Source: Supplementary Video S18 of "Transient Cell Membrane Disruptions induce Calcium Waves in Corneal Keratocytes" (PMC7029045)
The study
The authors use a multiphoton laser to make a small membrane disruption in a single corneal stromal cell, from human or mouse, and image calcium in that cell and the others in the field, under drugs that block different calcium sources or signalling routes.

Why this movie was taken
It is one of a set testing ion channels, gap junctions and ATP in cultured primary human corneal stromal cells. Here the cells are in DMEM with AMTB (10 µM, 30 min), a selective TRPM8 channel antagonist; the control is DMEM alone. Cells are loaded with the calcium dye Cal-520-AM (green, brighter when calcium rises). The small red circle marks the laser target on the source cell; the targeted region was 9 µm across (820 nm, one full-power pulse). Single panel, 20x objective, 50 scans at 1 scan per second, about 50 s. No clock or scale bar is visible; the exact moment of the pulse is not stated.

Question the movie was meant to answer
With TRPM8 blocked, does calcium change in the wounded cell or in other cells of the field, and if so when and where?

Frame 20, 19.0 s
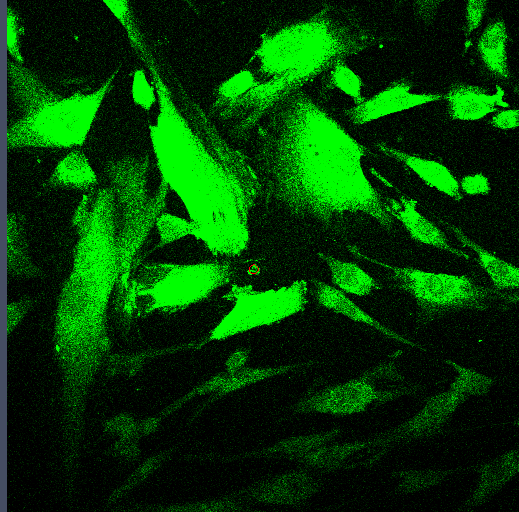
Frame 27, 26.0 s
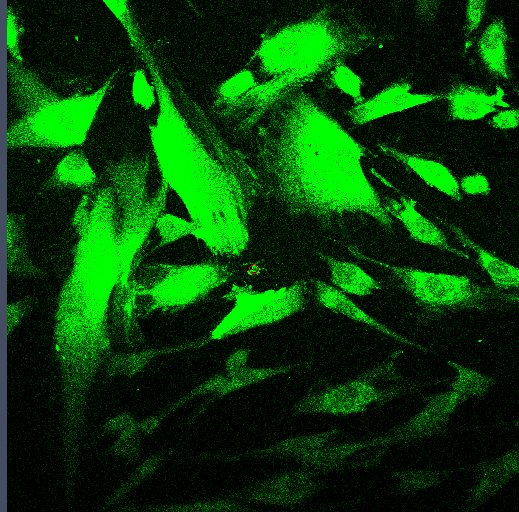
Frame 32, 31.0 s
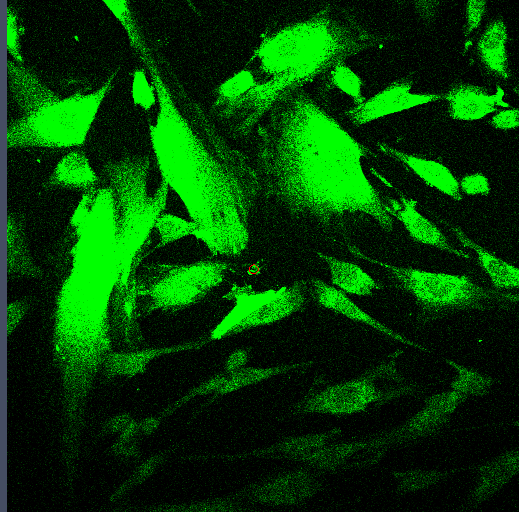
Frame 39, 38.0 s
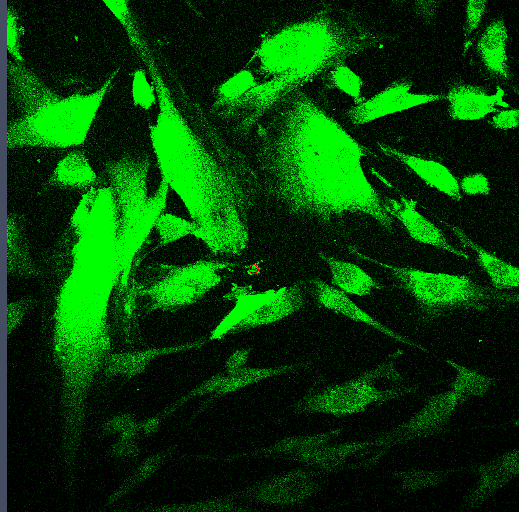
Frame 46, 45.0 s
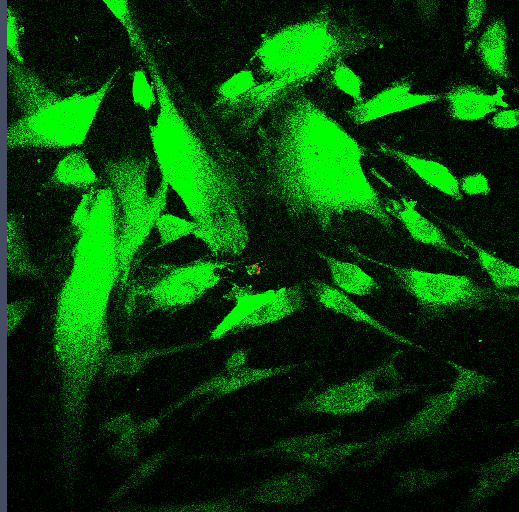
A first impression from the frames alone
Delayed, selective relay leaves from the unwounded end of the source cell and bypasses a closer cell. Seen: after about 10 s with little new recruitment, Cal-520 rises in the third cell at the tail touching the source cell's far margin (about 13-16 s), moves up that cell, then appears in the fourth cell (from about 20 s) and the probable fifth (from about 26 s). The small cell between the source and upper neighbour, nearer the wound, shows no clear rise. Known: a diffusing agonist should normally reach nearer cells first. Inference: the late phase follows specific contacts, receptor differences or regenerated ATP release, not a uniform ATP cloud. The late path survives AMTB, so TRPM8 is not strictly required if the block was complete.

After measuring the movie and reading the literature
Calcium relay leaves wounded cell's far end
After one corneal cell is wounded, a slower round of calcium rises enters one neighbour beside the wounded cell's unwounded end and then appears in two more cells, while a small bright cell nearer the wound shows no comparable rise.

The tests that would decide mechanism (coupling map, P2 block, ATP challenge, unclipped imaging, unwounded fields) cannot be run on these files. What follows is about where and when calcium rose.

A laser wound lights up the source cell and two neighbours within about four seconds. A later round then occurs in all three cells the first reader named. Cell 3, lying against the source's unwounded margin, crosses detection at its tail at frame 15, its neck at 18 and its arms at 26-29. The front travels at about 6 um/s on an inferred scale. Its timing follows distance from the source surface (rho 0.98) rather than from the wound (0.42), and it moves towards parts slightly nearer the wound. These points belong to one cell, and the same rho comes from a single entry point, so the result shows where the wave entered, not how.

That is 1 of 3. In cells 4 and 5, wound distance predicts timing slightly better (0.85 against 0.79; 0.76 against 0.63). Cell 4 appears to start facing cell 3, but clipping blurs its onset. Cell 5 rises mainly from its body, although its process end creeps earlier beside a bright neighbour.

The bypass is weaker than claimed. The small cell is nearer the laser spot, but 20 px from the source surface against 6 for cell 3, 18 for cell 4 and 35 for cell 5. It gains at most 7%, like other unresponsive cells (6-8%). A percentile measure shows a small transient, yet the gap beside the upper neighbour brightens too, so this is undecided. A rise as large as cell 4's is excluded, since cell 4's right-middle started equally bright and saturated. The quiet interval is not clean either.

Late recruitment occurs in 4 of 5 other human movies, including undrugged S15, so AMTB need not cause it; whether TRPM8 was fully blocked is untested. Entry order was measured only in S15. Late cells without visible contact in S16 and S17, and late cells under 18a-GA in S19, count against strict contact wiring.

I favour local triggering at activated margins with unequal cell sensitivity (about 60%); diffusing ATP is the main rival, and in the paper apyrase, not 18a-GA, reduced the human response. Fig 1b already plots onsets near 15-20 s, and two-phase waves are known in astrocytes (PMC5640625). What remains new is a one-ended entry at the unwounded margin, in one cell of one movie.

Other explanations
1. ATP diffusing from the wound or whole source with unequal receptor sensitivity (about 25%, and a likely contributor). For: apyrase reduces human cell number and area; cells 4 and 5 correlate with wound distance; apparently isolated late cells in S16/S17. Against: cell 3's front runs towards points nearer the wound, though an agonist could start that wave at one sensitive end.
2. Strict gap-junction relay (about 10%). For: edge-to-edge order, Cx43 in the paper. Against: 18a-GA null, late cells in S19, isolated responders; block not verified by dye transfer.
3. Spontaneous events or other causes (about 5%). For: only one pre-wound frame, and a further left-edge cell rises from about frame 45 (62 to 86) with no traced link. Against: order in cell 3 and recurrence after wounding.
4. Display artefact: does not explain the onsets (cells 3 and 5 start dim; background stays 17-19) but limits the small-cell and cell-4 readings.
5. AMTB as cause: unlikely, since similar late recruitment occurs in S15 without drug. Completeness of block is untested, so independence from TRPM8 is not proven.

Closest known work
PMC7029045 (opened, source): staggered neighbour waves, ATP role, no 18a-GA effect in human culture, AMTB null; no path order.
Nearest other work, PMC5640625 (passages opened): astrocytes, fast gap-junction proximal phase and slow ATP distal phase at about 9 um/s; same two-phase form, different cell and stimulus.
PMC11023258 (passages opened): same wound method in corneal epithelium; 18a-GA and AMTB largely without effect, apyrase not reducing human cultured waves; no path analysis seen.
PMC3531288 (passages opened): endothelial chains, architecture shapes propagation; mechanical stimulus.
PMC5226819 (passages opened): model with connectivity and unequal sensitivity.
PMC3997029, PMC4126407: search openings only, network topology.
Left as new: the one-ended entry at the unwounded margin of a wounded human stromal cell, in one cell of one movie.

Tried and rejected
Rejected: clipping hiding a large small-cell response (cell 4 right-middle control). Not rejected: clipping hiding a small one. My first reading of a weak small-cell transient was tested against other cells and the adjacent gap and is now undecided. Wound distance as sole predictor: fails in cell 3, holds in cells 4 and 5. Cell 5 recruited through the lower neighbour: less likely because its body half-rises first, but the process end creeps earlier, so not excluded. AMTB as cause: unlikely from S15. The S20 contrast was not used as evidence because field and loading differ. Onset-map speckle and half-rises in clipped pixels were ignored.

